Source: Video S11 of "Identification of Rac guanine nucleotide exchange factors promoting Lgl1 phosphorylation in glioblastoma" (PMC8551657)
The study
The authors use CRISPR/Cas9 to knock out PREX1, an activator of the GTPase Rac, in glioblastoma cells from patients. They then study Lgl1 phosphorylation, cell shape, movement and differentiation state.

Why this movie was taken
It is the untreated half of a pair. The cells are PREX1-knockout cells from a second patient (PriGO9A), carrying a lentiviral construct that expresses PREX1 (its DHPH domain, Flag-tagged) only when doxycycline is added. Here no doxycycline was given; the partner movie has it. The caption says "9A/clone 4" but the text and figure describe the 9A knockout as clone 18, so the clone is unsure. Single-panel phase contrast, grey, with no fluorescent marker; cells on laminin, 37 °C, 10× objective. Methods give one image every 10 min for 90 min, but the file has about 29 distinct frames, so its true length is unsure. No clock or scale bar is visible in the two frames seen.

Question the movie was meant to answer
Without induced PREX1, how do these cells change shape, what do their edges do, and how far do they move?

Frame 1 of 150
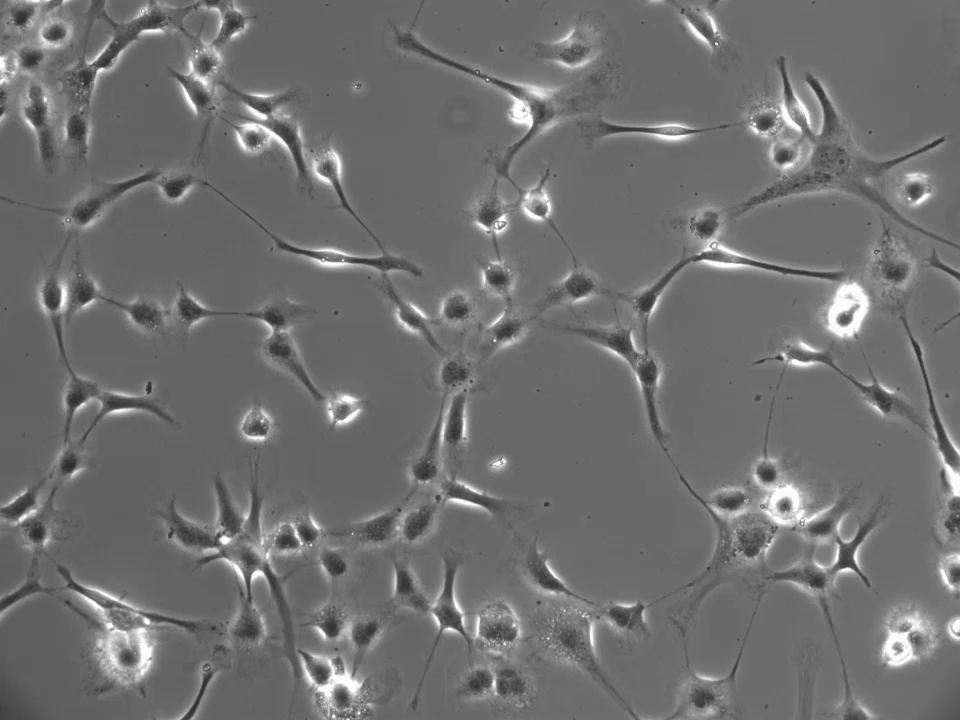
These are patient-derived glioblastoma cells on laminin, which they grip through integrin adhesions while actin polymerisation pushes the edge out and myosin contraction pulls the body and rear along. In such cells, Rac typically drives branched actin assembly through WAVE and Arp2/3, building lamellipodia. PREX1 switches Rac on by loading it with GTP, in other systems downstream of PIP3 and Gβγ. Here PREX1 is knocked out and its inducible DHPH domain, the catalytic part, should stay off without doxycycline, apart from possible leak. Other Rac activators remain, so the movie tests what shape and movement they can support on their own.

At the start, most cells are attached and drawn out into spindle or branched forms, with thin processes that often reach a neighbour and link cells into chains. Taut, concave margins between processes suggest that contractile tension is borne at a few adhesive ends. Spreading is not abolished: a few large cells, and the flat sheet on a cell near the top centre, show broad thin lamellae. Scattered phase-bright round cells are weakly attached, and could be dividing or dying. The elongated look fits low Rac-driven protrusion, but one frame cannot show whether processes are growing, retracting or static, and without the induced partner it cannot be assigned to PREX1 loss.

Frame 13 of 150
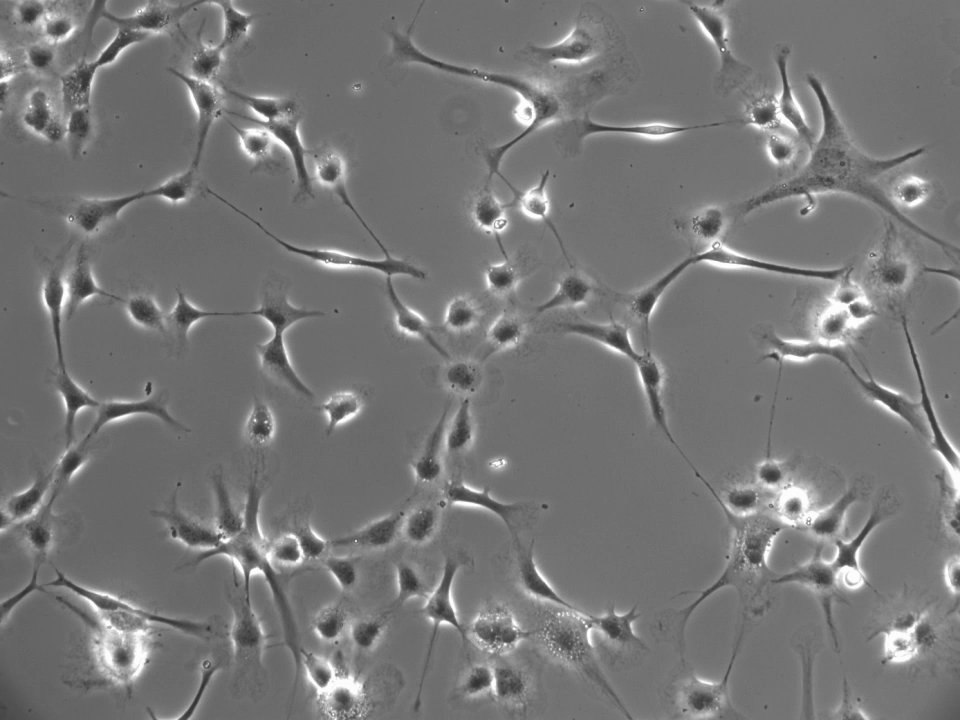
Without induced PREX1, the cells remodel their edges and contacts much more than they move their bodies. Most nuclei shift by less than a cell length, while thin fans open at several process tips and the cell near the top centre spreads its sheet wider. This is probably branched actin assembly driven by other Rac activators, or by leak from the construct, so my earlier hint of low Rac-driven protrusion needs tempering: protrusion is active but local.

Contacts are also being released. The large granular cell at lower right loses its thin link to the spiky neighbour early in the interval and keeps a shorter process, and a rounded cell at centre-left parts from the spindle cell above it. Myosin pulling against weak adhesions would explain both.

The brightest round cell, at right, was already waisted and now resolves into three dark-centred bodies, two small and alike and one larger. The small pair could be sisters finishing cytokinesis beside a third cell, or all three could come from one abnormal division; blebbing is less likely. The bright sphere beside the small four-armed cell, next to the granular cell, appears abruptly, so it may have drifted in.

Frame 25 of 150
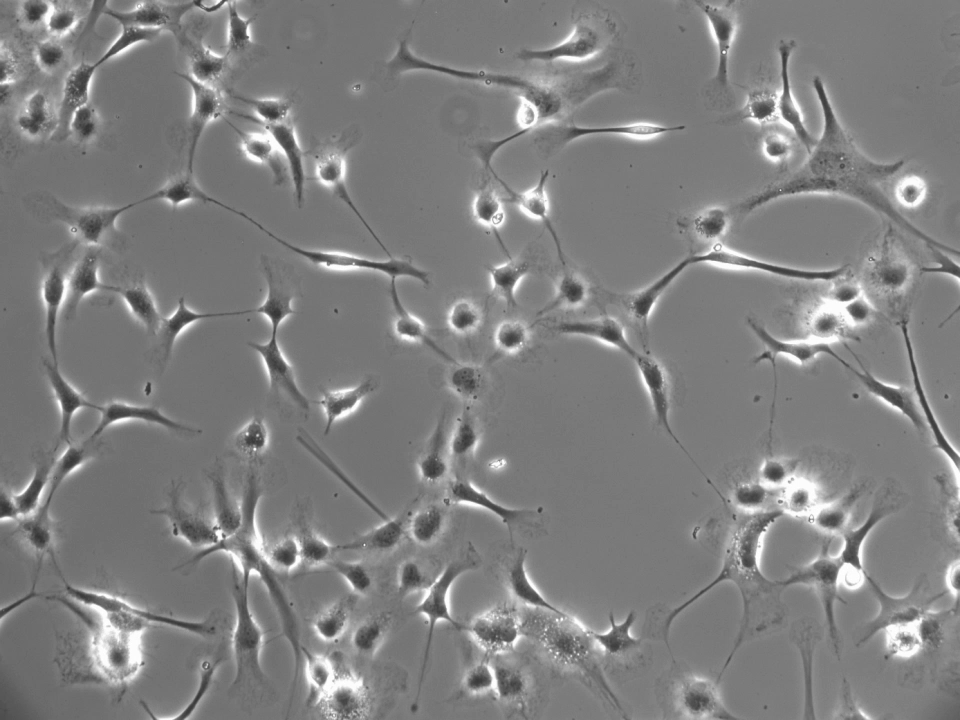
Individual cells now pair protrusion at one end with release at the other, although most bodies still travel little. The clearest case is the upper-centre spindle cell. It stays tethered to its neighbour for about half the interval, then lets go and its process shortens as the fan at its opposite end creeps outward. Stored myosin tension probably shortens the arm once adhesion fails. The neighbouring sheet also draws in late, so its earlier widening was not lasting.

The large granular cell at lower right opens new lamellae along its flank and at its process tips, and the compact centre-left cell draws out into a spindle. Meanwhile, the round cell beside the large star-shaped cell at upper right tightens into a brighter sphere, as in mitotic rounding or detachment. The two small bodies below the star-shaped cell now look like separate cells with dark centres, favouring division over blebbing, while the larger bright body next to them spreads a thin lamella on its free side and starts to edge away. The residual protrusion shows that edge dynamics continue without induced PREX1, barring leak.

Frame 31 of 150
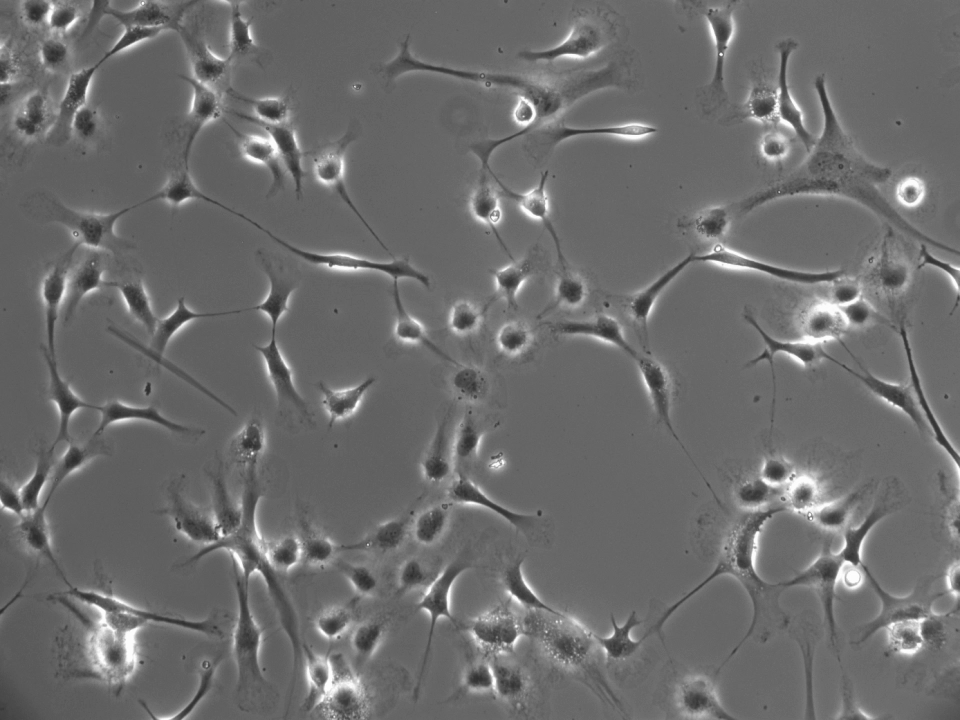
The cells keep trading extension for release, mostly at the tips of their processes, while nearly all the bodies stay put. In the upper-centre spindle cell, the arm that let go earlier keeps shortening toward a brighter, thicker body, which fits continued myosin-driven recoil at an end with little remaining adhesion. The star-shaped cell likewise pulls in and blunts one arm while its other long arms hold, so adhesion is probably failing tip by tip rather than across the cell.

The large granular cell extends the process facing the spiky neighbour it lost contact with, and now nearly reaches it. This suggests that released arms can probe again, with residual Rac activity or Cdc42-driven actin as possible drivers. Its flank lamella persists. The sphere beside the star-shaped cell stays round and undivided, leaving mitosis or detachment open. The long straight rod drifts freely between cells, so it is not a process.

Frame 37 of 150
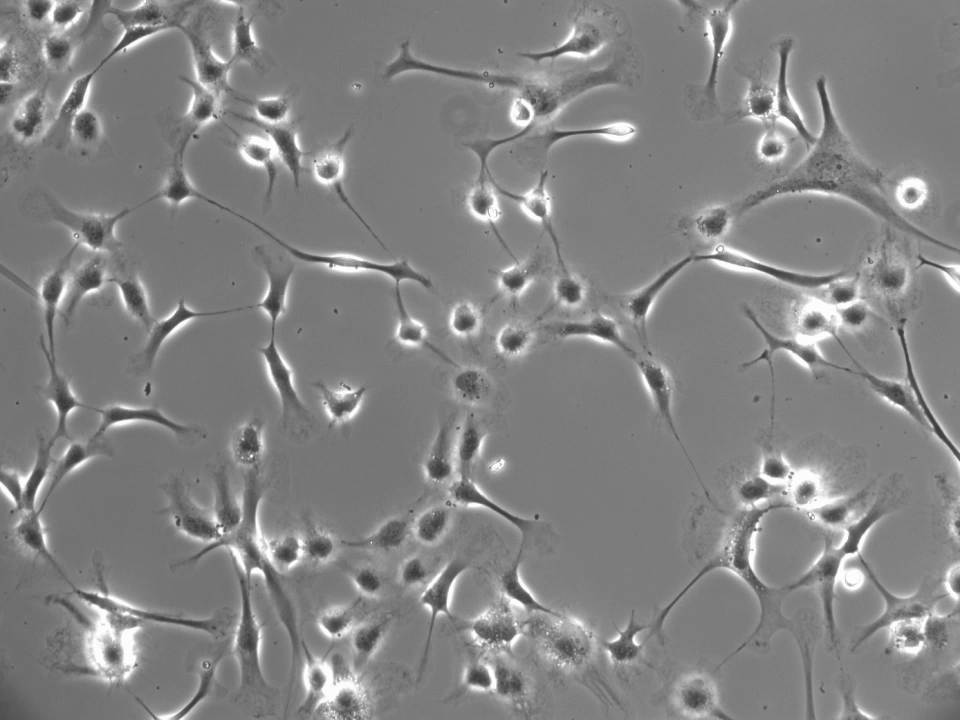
The cells are still reshaping process by process, now making contacts as well as releasing them. The clearest gain is below centre, where one spindle cell's upper process again joins the foot of a neighbour, restoring a link that had thinned and parted in the preceding frames. Actin-driven extension along laminin, from either side, probably closed the gap; that it lasts, or forms a cadherin junction, is not shown.

The star-shaped cell finishes retracting its short, blunted arm into the body while its long arms stay anchored, supporting adhesion failure one tip at a time. The upper-centre spindle cell likewise shortens further and brightens, and the compact centre-left cell pulls in one of its points, so its earlier elongation did not continue. The thickening of these bodies fits contraction outpacing local adhesion.

The granular cell keeps its flank lamella, but its lower thin process shortens beside a thickening arm. The sphere remains undivided, and most nuclei barely move.

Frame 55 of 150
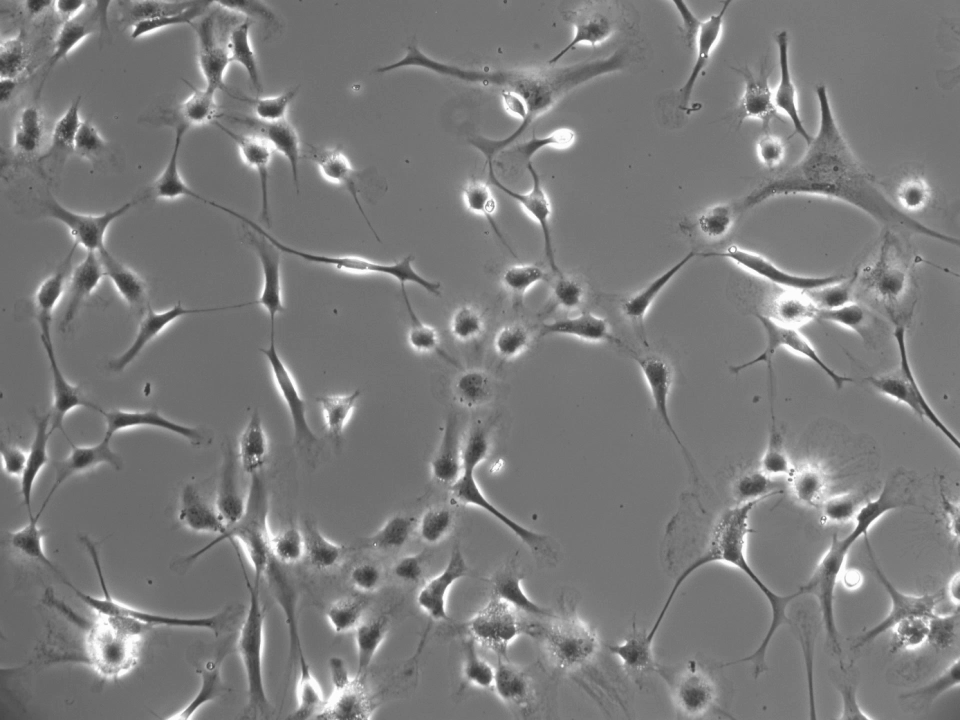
The upper-centre spindle cell now turns contraction into body movement. Its bright body slides steadily along the shortened process toward the sheet-bearing neighbour, while the far end holds. This is the expected result once adhesion at one end has failed: myosin pulls the body toward whichever end still grips laminin. The bright cell below the star-shaped cell moves differently, advancing nearly one body width behind its own thin lamella and away from the two small cells it started beside.

Contacts remain temporary. The bridge below centre holds at first, frays in mid-interval and is gone by the end, leaving a fan at the upper neighbour's foot while the lower cell's process draws back, so no lasting junction formed. The granular cell, by contrast, appears to regain contact with its spiky neighbour. Its flank lamella widens as its lower, fan-tipped arm thins to a stalk, so protrusion is being redistributed within one cell, probably through competition for membrane and active Rac.

The compact centre-left cell flattens and opens a thin sheet, and the bright cell above the granular one spreads a broad radial skirt. Without induced PREX1, cells can therefore still spread, barring construct leak, though most nuclei travel little.

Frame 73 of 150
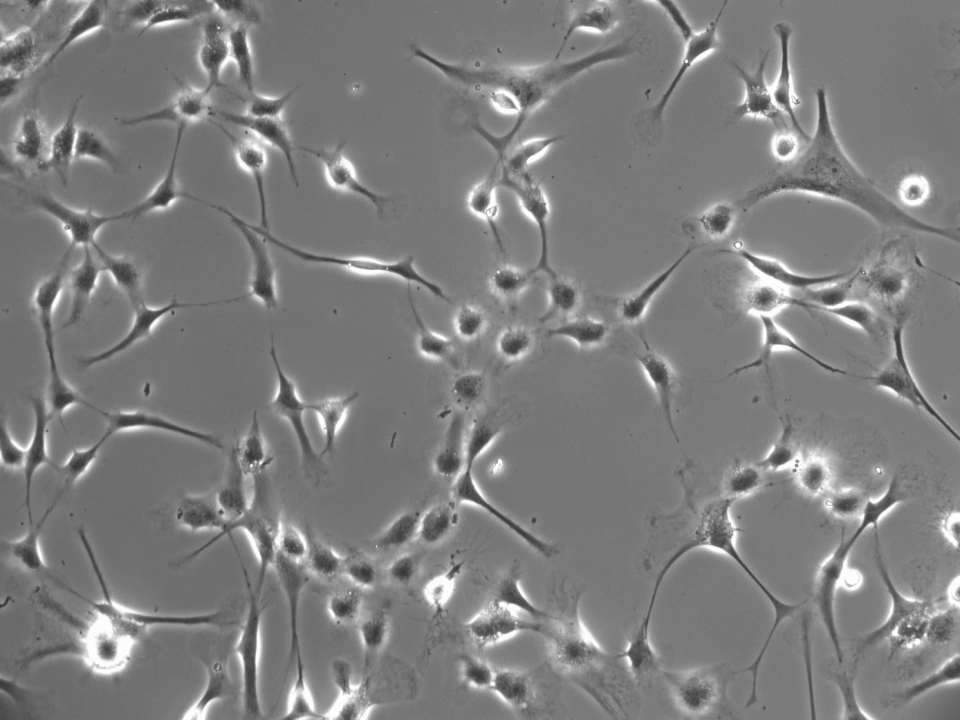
A few cells now carry the body along behind a protrusion, while most nuclei still travel little. The clearest is the bright cell below the star-shaped cell: its body moves another body width into the thin lamella ahead of it, continuing its earlier advance, probably as myosin contraction draws it toward the newly adhered front. The granular cell's nucleus also shifts by over half its own width toward its upper and flank lamellae as the long arms behind it stretch. To the left of centre, a cell with a small fan loses its long thin tail and lengthens toward the fan. The upper-centre spindle cell finishes its slide and flattens beside its neighbours, losing its bright halo, so its recoil ended in re-adhesion rather than detachment.

Elsewhere contraction wins. Below centre, a branched cell to the left of the broken bridge collapses within one or two images into a bright, ragged body, leaving thin beaded strands where its arms were. That fits abrupt loss of adhesion, perhaps the start of death. The upper neighbour's fan narrows to a point. The granular cell keeps its spiky neighbour, but its flank lamella becomes smaller and ragged. Both spheres near the star-shaped cell remain undivided. Residual Rac activity, with leak not excluded, could support these individual moves, but sheets seem short-lived.

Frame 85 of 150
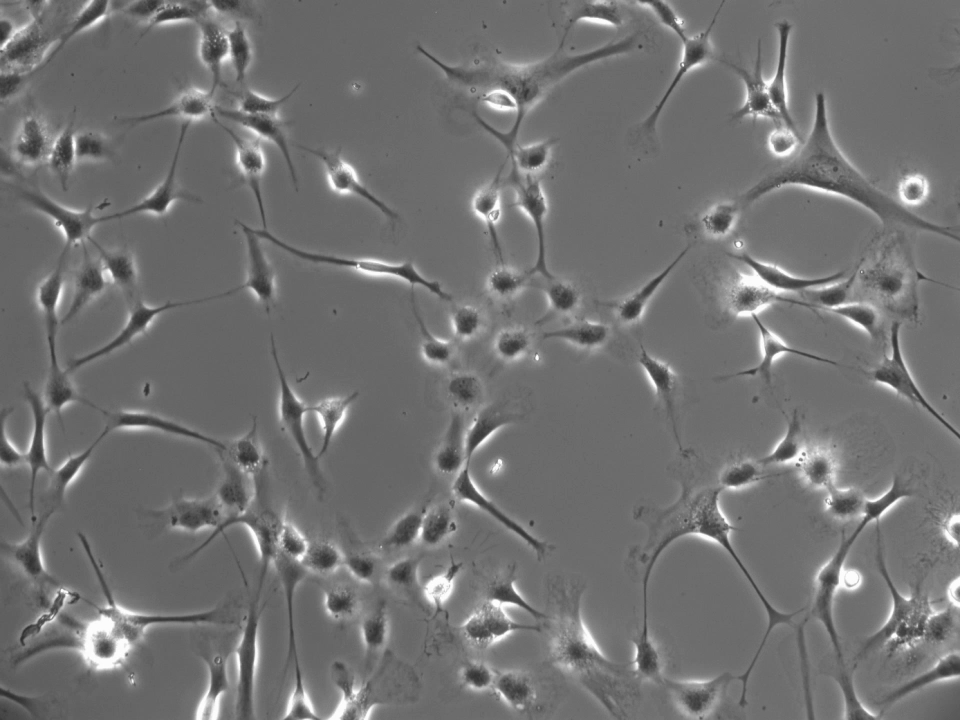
The cells keep exchanging tip adhesions, and one is still carrying its body forward. The bright cell below the star-shaped cell advances further into its thin leading lamella, so its earlier steps were sustained, as expected if new front adhesions hold while myosin draws the body in. Its flat neighbour to the right now shows a broad sheet with a sharper edge.

Contacts turn over in both directions. At upper left, a chain cell shortens the process that reached toward the long central spindle, while a lower cell extends a process to a chain cell. Right of centre, a spindle cell's tail comes close to or touches the granular cell's lamella, but the small tripod cell loses its thin downward strand. The upper-centre spindle cell, having reached its neighbours, pulls in its point and becomes compact, and two fans at process tips narrow, suggesting local protrusion fades before the body follows. Most nuclei still move little without induced PREX1; leak remains possible.

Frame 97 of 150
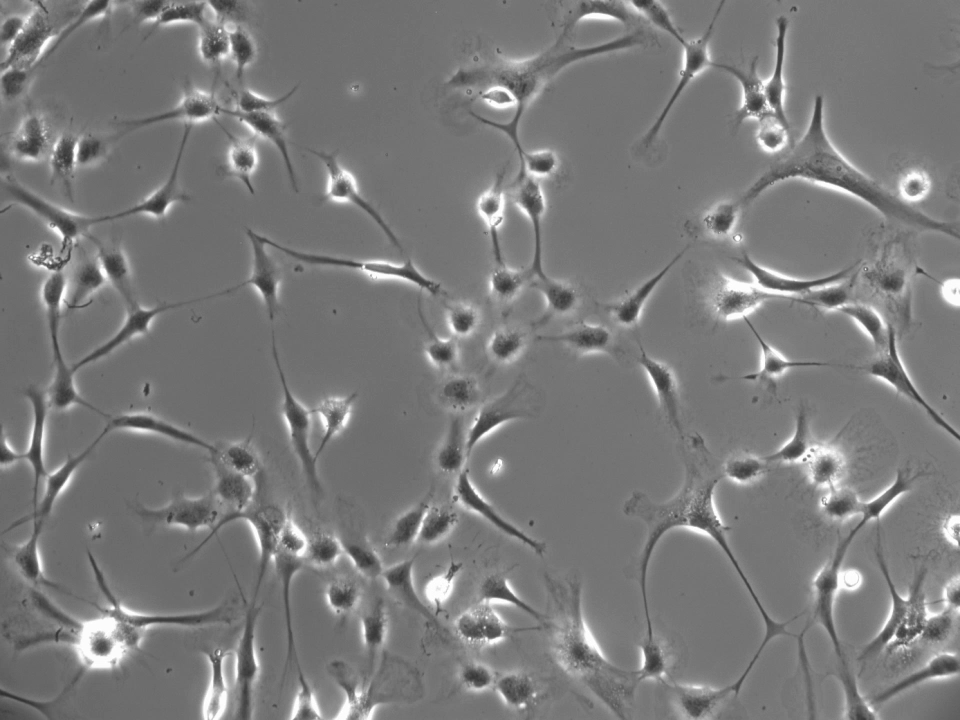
The cells are redistributing protrusion again, and sheets that seemed established prove short-lived. The large sheet-bearing cell near the top centre draws in its long pointed arm, then fans a broad thin lamella from the shortened end. Protrusion can therefore restart where an adhesion has just given way, perhaps through residual Rac activity. Conversely, the flat cell beside the advancing bright cell narrows and frays, losing the sharp-edged sheet noted last time. The bright cell itself advances about half a body width, close to its earlier pace.

Contacts strengthen in places. The granular cell extends its upper lamella along the nearby spindle's tail, so their near-contact now looks like a bridge, while its flank shrinks to a rounded lobe. Left of centre, two spindles nearly close the gap between their facing tips. The upper-left chain cell keeps withdrawing its process and becomes compact, consistent with continued contraction. Below centre, the cell whose fan narrowed keeps a pointed tip without re-forming a sheet, and the collapsed ragged cell stays bright and does not respread. Most nuclei barely move.

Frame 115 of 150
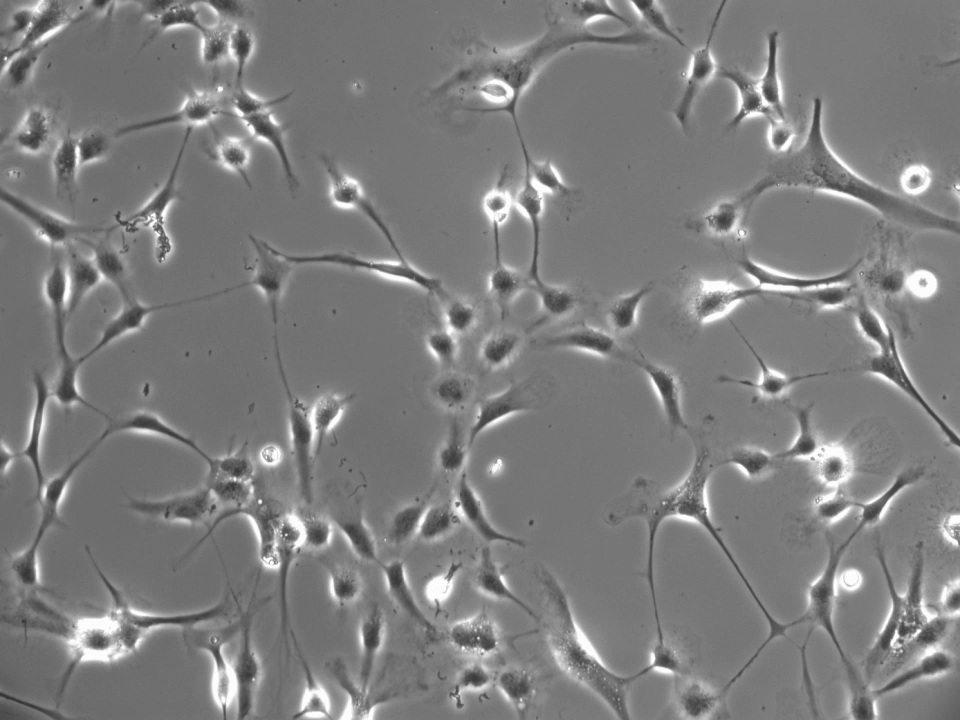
A rounded cell now enters from the right-hand field edge and settles against the flat cell. It moves in along a thin process already anchored beside the flat cell, which shortens as the bright sphere arrives. The sphere has probably been drawn in along its own remaining attachment, as mitotic cells can keep retraction fibres after rounding; detachment could look the same.

Elsewhere failing adhesions let long processes recoil. Near the star-shaped cell, a spindle steadily withdraws the long pointed arm that had reached up toward it and becomes compact. A second spindle, near the top edge, loses its fan-tipped foot and draws in much of that process. Steady shortening over several frames fits myosin contraction as grip is lost.

Protrusion reappears too. The granular cell regrows its rounded flank lobe into a fan, so its earlier shrinkage was temporary, and the compact upper-centre cell opens a small new sheet. The bright migrating cell also advances further into its front lamella, making it the most persistent mover. Below centre, a broad, frayed cell smooths into a long spindle, probably consolidating along one axis. Without added doxycycline, residual Rac activity (or leak) apparently supports repeated protrusion, but seldom lasting travel.

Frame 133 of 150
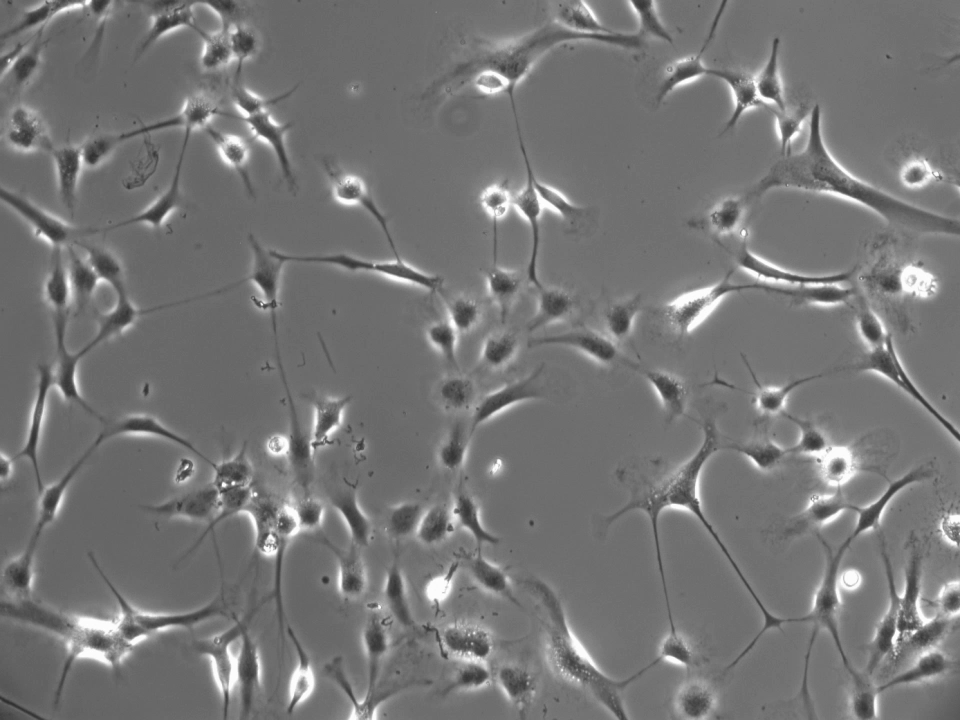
The cells keep trading contacts while one mover carries on. The bright cell below the star-shaped cell again draws its body into its front lamella, which narrows from a fan to a wedge as the tail behind it lengthens. The front has probably become the main anchor that myosin pulls against, with little new lamella assembling ahead.

Its small tripod neighbour steadily shortens the arm pointing toward it, but gains a thin link to the cell below. At upper left, a compact cell joins a chain cell's process. Near the upper-right edge, a rounded cell spreads into a small spindle, so rounding there was reversible. The granular cell's flank fan fades again, leaving a pointed arm.

The sphere that moved in beside the flat cell stays smooth until late in the interval, then becomes lobed within one image. It now shows two main lobes of similar size with small blebs at its outer edge. That fits cytokinesis with blebbing at the poles, though death-related blebbing remains possible. Residual Rac activity, or leak, still appears able to support spreading.

